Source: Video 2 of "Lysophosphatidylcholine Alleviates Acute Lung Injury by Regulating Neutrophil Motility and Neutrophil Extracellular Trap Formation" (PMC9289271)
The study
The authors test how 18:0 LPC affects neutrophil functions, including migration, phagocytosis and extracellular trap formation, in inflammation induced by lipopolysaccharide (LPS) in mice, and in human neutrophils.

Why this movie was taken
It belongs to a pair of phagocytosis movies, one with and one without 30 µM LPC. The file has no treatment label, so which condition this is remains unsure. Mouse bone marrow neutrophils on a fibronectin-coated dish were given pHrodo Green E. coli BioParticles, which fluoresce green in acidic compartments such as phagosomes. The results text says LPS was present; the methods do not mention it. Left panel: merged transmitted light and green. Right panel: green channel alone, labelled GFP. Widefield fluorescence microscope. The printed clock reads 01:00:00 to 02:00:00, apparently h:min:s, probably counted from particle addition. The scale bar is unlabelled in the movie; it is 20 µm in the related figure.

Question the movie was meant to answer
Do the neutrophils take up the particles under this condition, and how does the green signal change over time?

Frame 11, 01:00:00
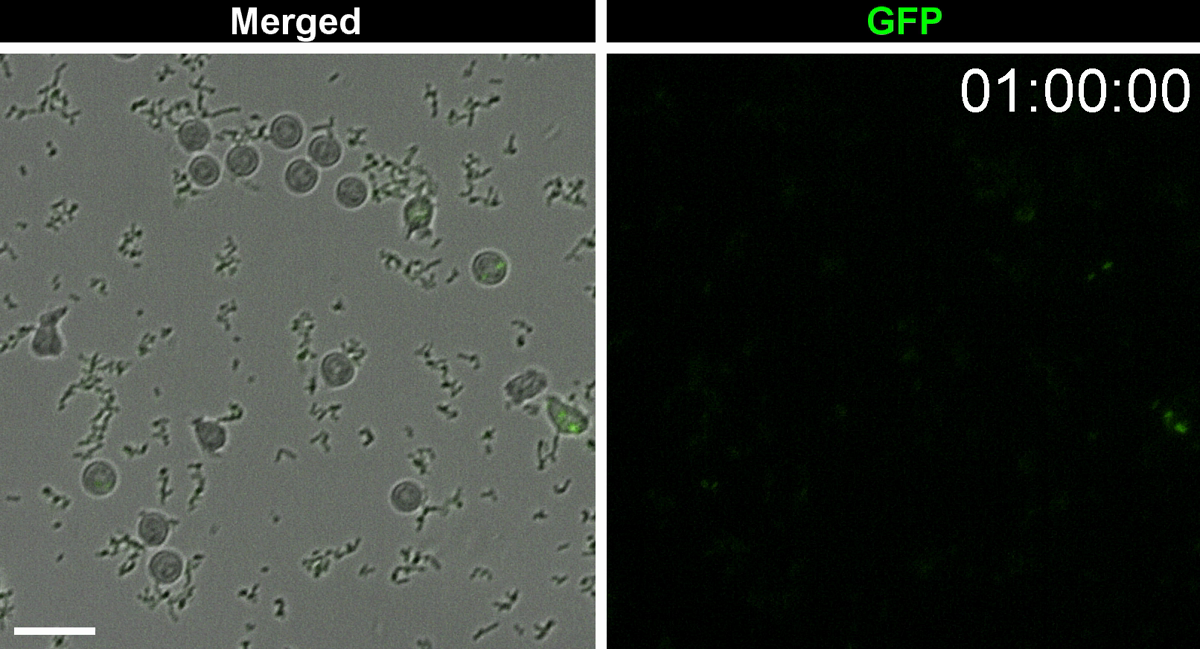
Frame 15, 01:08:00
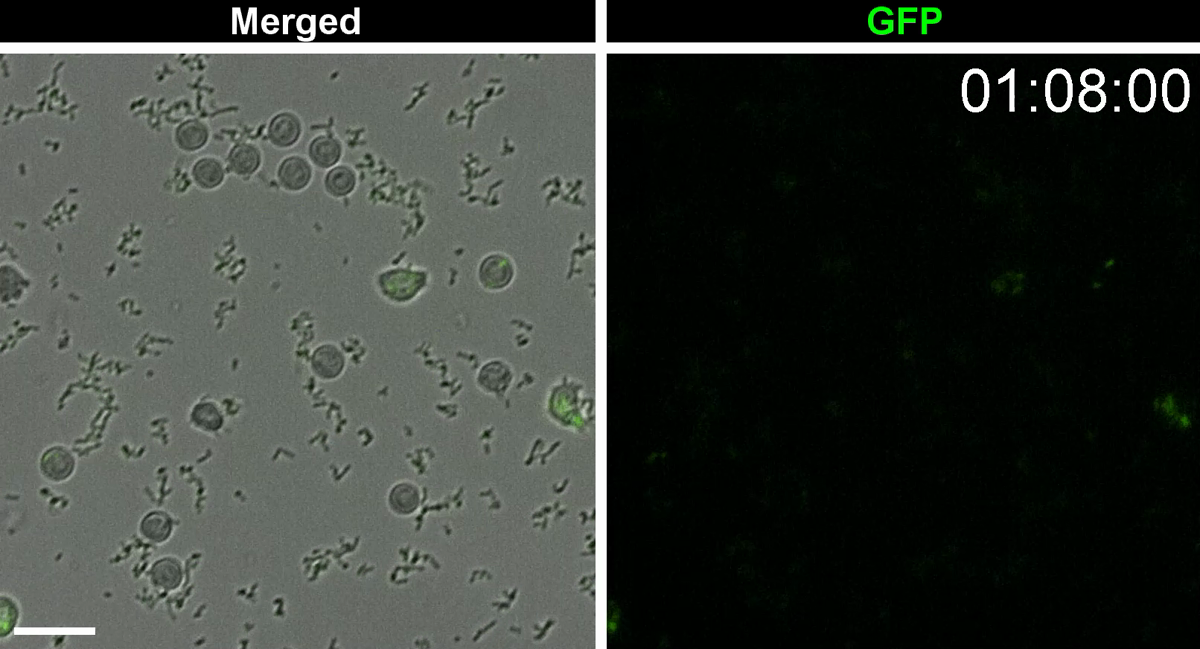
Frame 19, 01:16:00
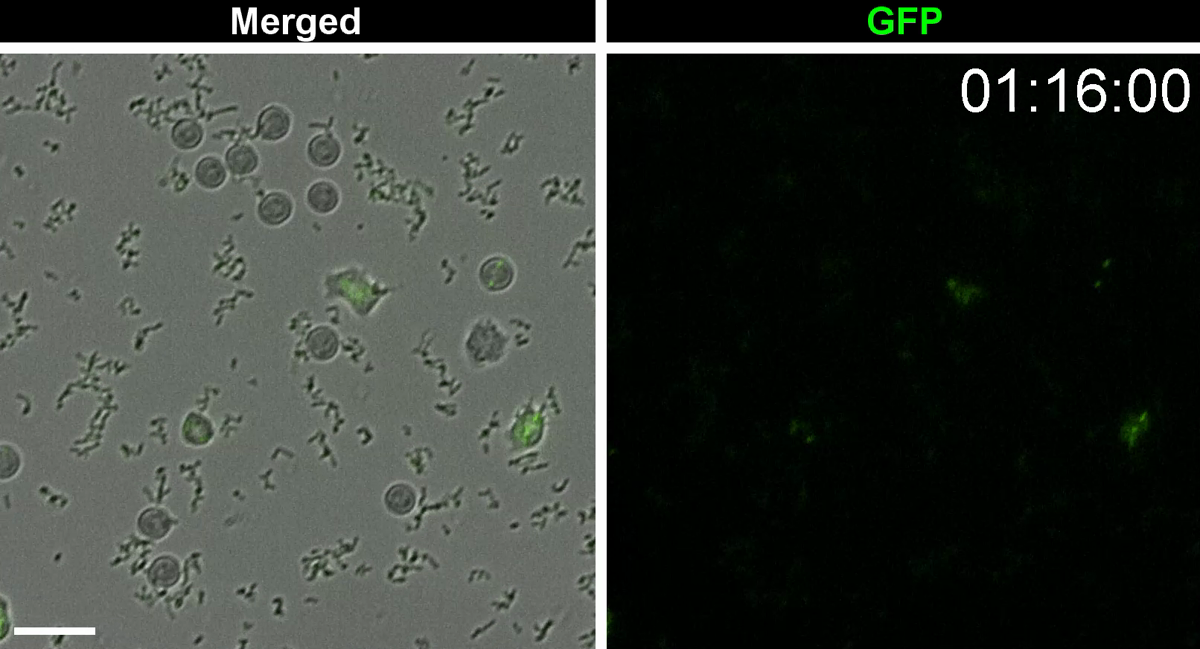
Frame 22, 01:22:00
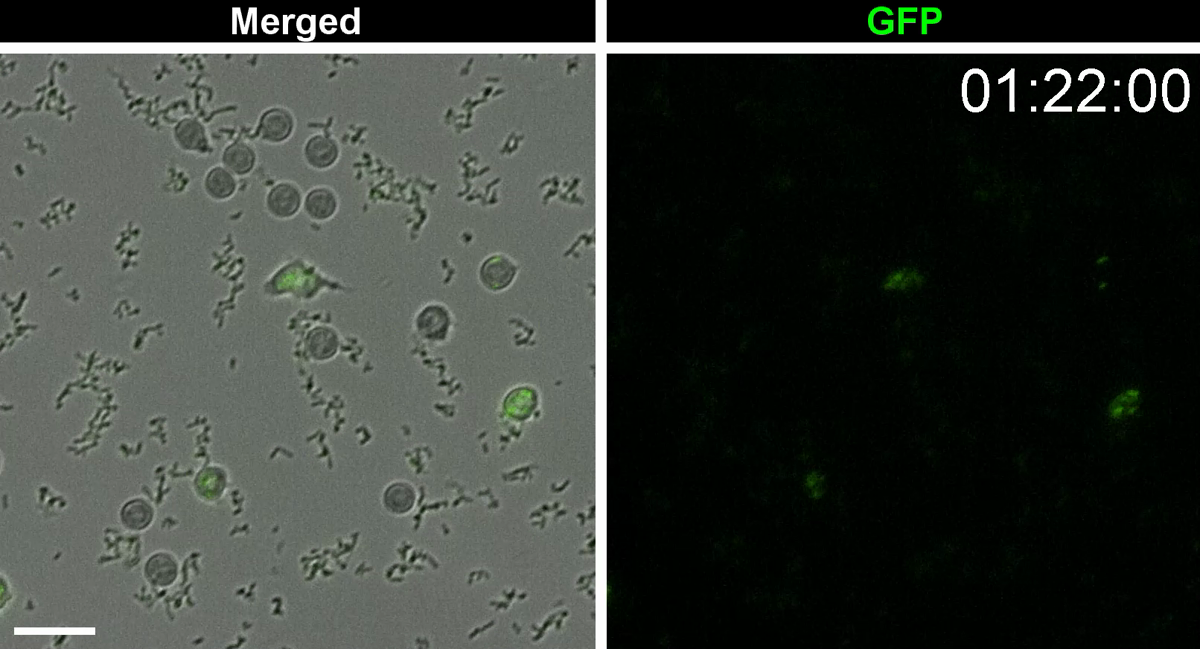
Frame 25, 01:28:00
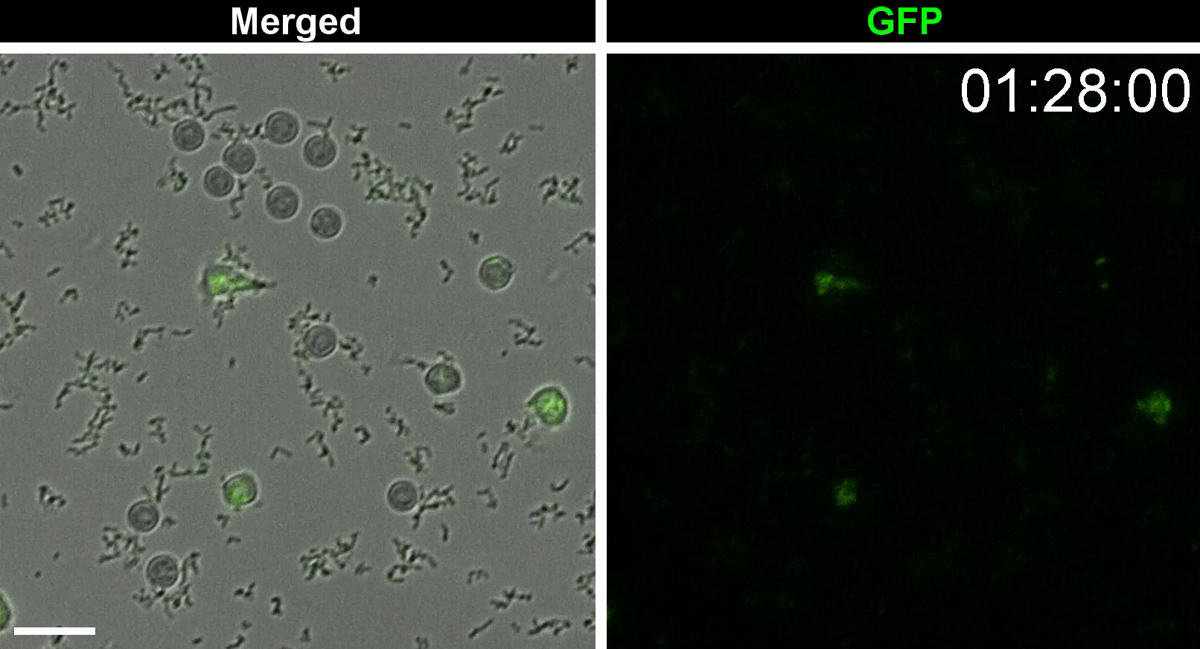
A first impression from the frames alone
Cell shape at one hour appears to predict which neutrophils become strong feeders. Seen: the four cells that become strongly pHrodo-positive are the four that were already elongated or irregular at 01:00 and stayed in view. Two of them were still dark then. The fifth irregular cell left the field early. None of the roughly dozen round cells polarizes for long or becomes strongly positive, although several touch bacteria all hour. This is sharper than 'a minority eats': the commitment seems to precede acidification and no cell is recruited from the round pool. Inference: an adhesion, priming or maturity state set before 01:00 gates feeding. Bone marrow preparations are known to mix maturity stages, and some round cells could be poorly viable. One field and few cells, and cell identities are inferred by following two-minute steps.

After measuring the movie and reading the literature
Two dark, irregular neutrophils later filled with particles
In one hour of film, the 2 of 2 tracked neutrophils that were irregular and moving while still dark later filled with glowing bacterial particles, while 0 of 11 dark round neighbours did; the other two strong eaters were already glowing at the start, so they cannot show which came first.

The claim that shape forecasts feeding rests on two cells, and the only comparable movie cannot test it. Neutrophils must spread and push out membrane to take in bacteria, so shape and appetite should go together; the first reader asked whether shape comes first.

The title card identifies the LPC condition. The split is real. Four cells (A-D) reach a strong pHrodo signal, 44-67 grey levels above their surroundings, while 11 of 11 dark round cells stay at or below 1.6. Feeders are irregular in 26-71% of frames, others in 0-19%.

The order is much weaker. A and B were already green at 01:00. C and D were dark. D crawled dark for about 24 minutes, met a bacterial chain at 01:24 and was green by 01:28. C was touching bacteria at 01:00 and turned green by about 01:12. Two of two against none of eleven gives p=0.013, chosen after seeing the outcome. A fifth irregular cell left dark. By one-frame axis ratio C ties with a round non-feeder. Two round cells hold a weak, steady signal, and others deform briefly and round up again.

The no-LPC movie repeats the split: four feeders, none of thirteen measured dark cells recruited. Its feeders were all green at the start and no more elongated at 01:00 (p=0.30). One feeder there was mostly round, two dark cells near the field edge measured irregular, and three dark cells moved as fast as feeders. The split is therefore not specific to LPC, but shape is an imperfect marker.

The best reading, inferred, is a pre-existing difference in state between an activated minority and a resting, immature or damaged majority. Several round cells sit against bacteria through the hour. Encounter is not excluded: particle density was higher around A, B and the Video1 feeders, though not around C and D. The paper's flow plots show pHrodo-high cells that are CD11b-high, stained after feeding; macrophages form one positive peak. I found no viability, maturity or pH-insensitive label for the imaged cells, and Image1 was not opened.

A human study already argued for pre-set phagocytic capacity, found no predictive surface marker, and showed that non-feeders could eat later. What is left as new is a visible shape cue before signal, in two cells. I judge it a new case of a known kind, worth a blinded tracking experiment from particle addition.

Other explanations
1. Feeding drives shape (reverse order). For: A, B and all 4 Video1 feeders were green at first frame; C touched a chain at 01:00. Against: D, one cell, was irregular and dark for about 24 min. Unacidified particles already inside C or D are not excluded. About 20% as main cause.
2. Encounter. For: higher particle density around 6 of 8 feeders' mean values or at the top of the dark-cell range, though the ring measure can include the feeder's own irregular edge and so is not a clean test. Against: C and D had no denser surroundings than dark cells; several round cells stay dark in lasting contact by eye. About 25% as main cause.
3. Round cells damaged or dead. Against: some deform briefly and shift. No viability dye. About 20% for a large share.
4. Round cells hold bacteria in non-acidic phagosomes. No obvious load in transmitted light, but untested. About 10%.
5. Round cells ate early and are refractory. Fits g8 and g14, not the 11 dark cells. About 10%.
6. Tracking or display artefact. Identities A-D are continuous by tracker (A and D stitched from two pieces) and by eye. <5%.
Rivals overlap, so figures do not sum to 100%.

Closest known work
Nearest, opened: PMC5684128, 'competitive phagocytosis'. Same: human neutrophils differ in phagocytic capacity and the authors argue it is intrinsic, not feed-forward. Differs: S. aureus, suspension, flow cytometry, no shape or motility. Twelve surface markers did not identify feeders beforehand; sorted non-feeders could later eat and >97% ate at high dose, which speaks against permanent incompetence of round cells. Left as new: shape as a visible cue before signal, on two cells.
Opened: PMC6471475, review linking spherical-to-flattened change and phagocytosis; no fate prediction in passages read.
Abstract only: PMC8129206, neutrophil maturity continuum with immature cells largely in marrow; PMC9606682, CXCR2 loss has opposite effects on phagocytosis in spleen and marrow, so maturity cannot be assumed to predict feeding.

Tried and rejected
One-frame axis ratio as a clean classifier: C ties with r1, and Video1 feeders do not differ (p=0.30). Speed as a general classifier: separates dark cells in the main movie, not in Video1 (p=0.13). Local particle density as a clean test of encounter: inconclusive, since it is higher for A, B and Video1 feeders but not for C and D, and the ring can include cell edge. Saturation, drift and repeated data frames as artefacts: rejected. Nine literature searches: no title or abstract returned described shape before uptake as a predictor in single neutrophils.

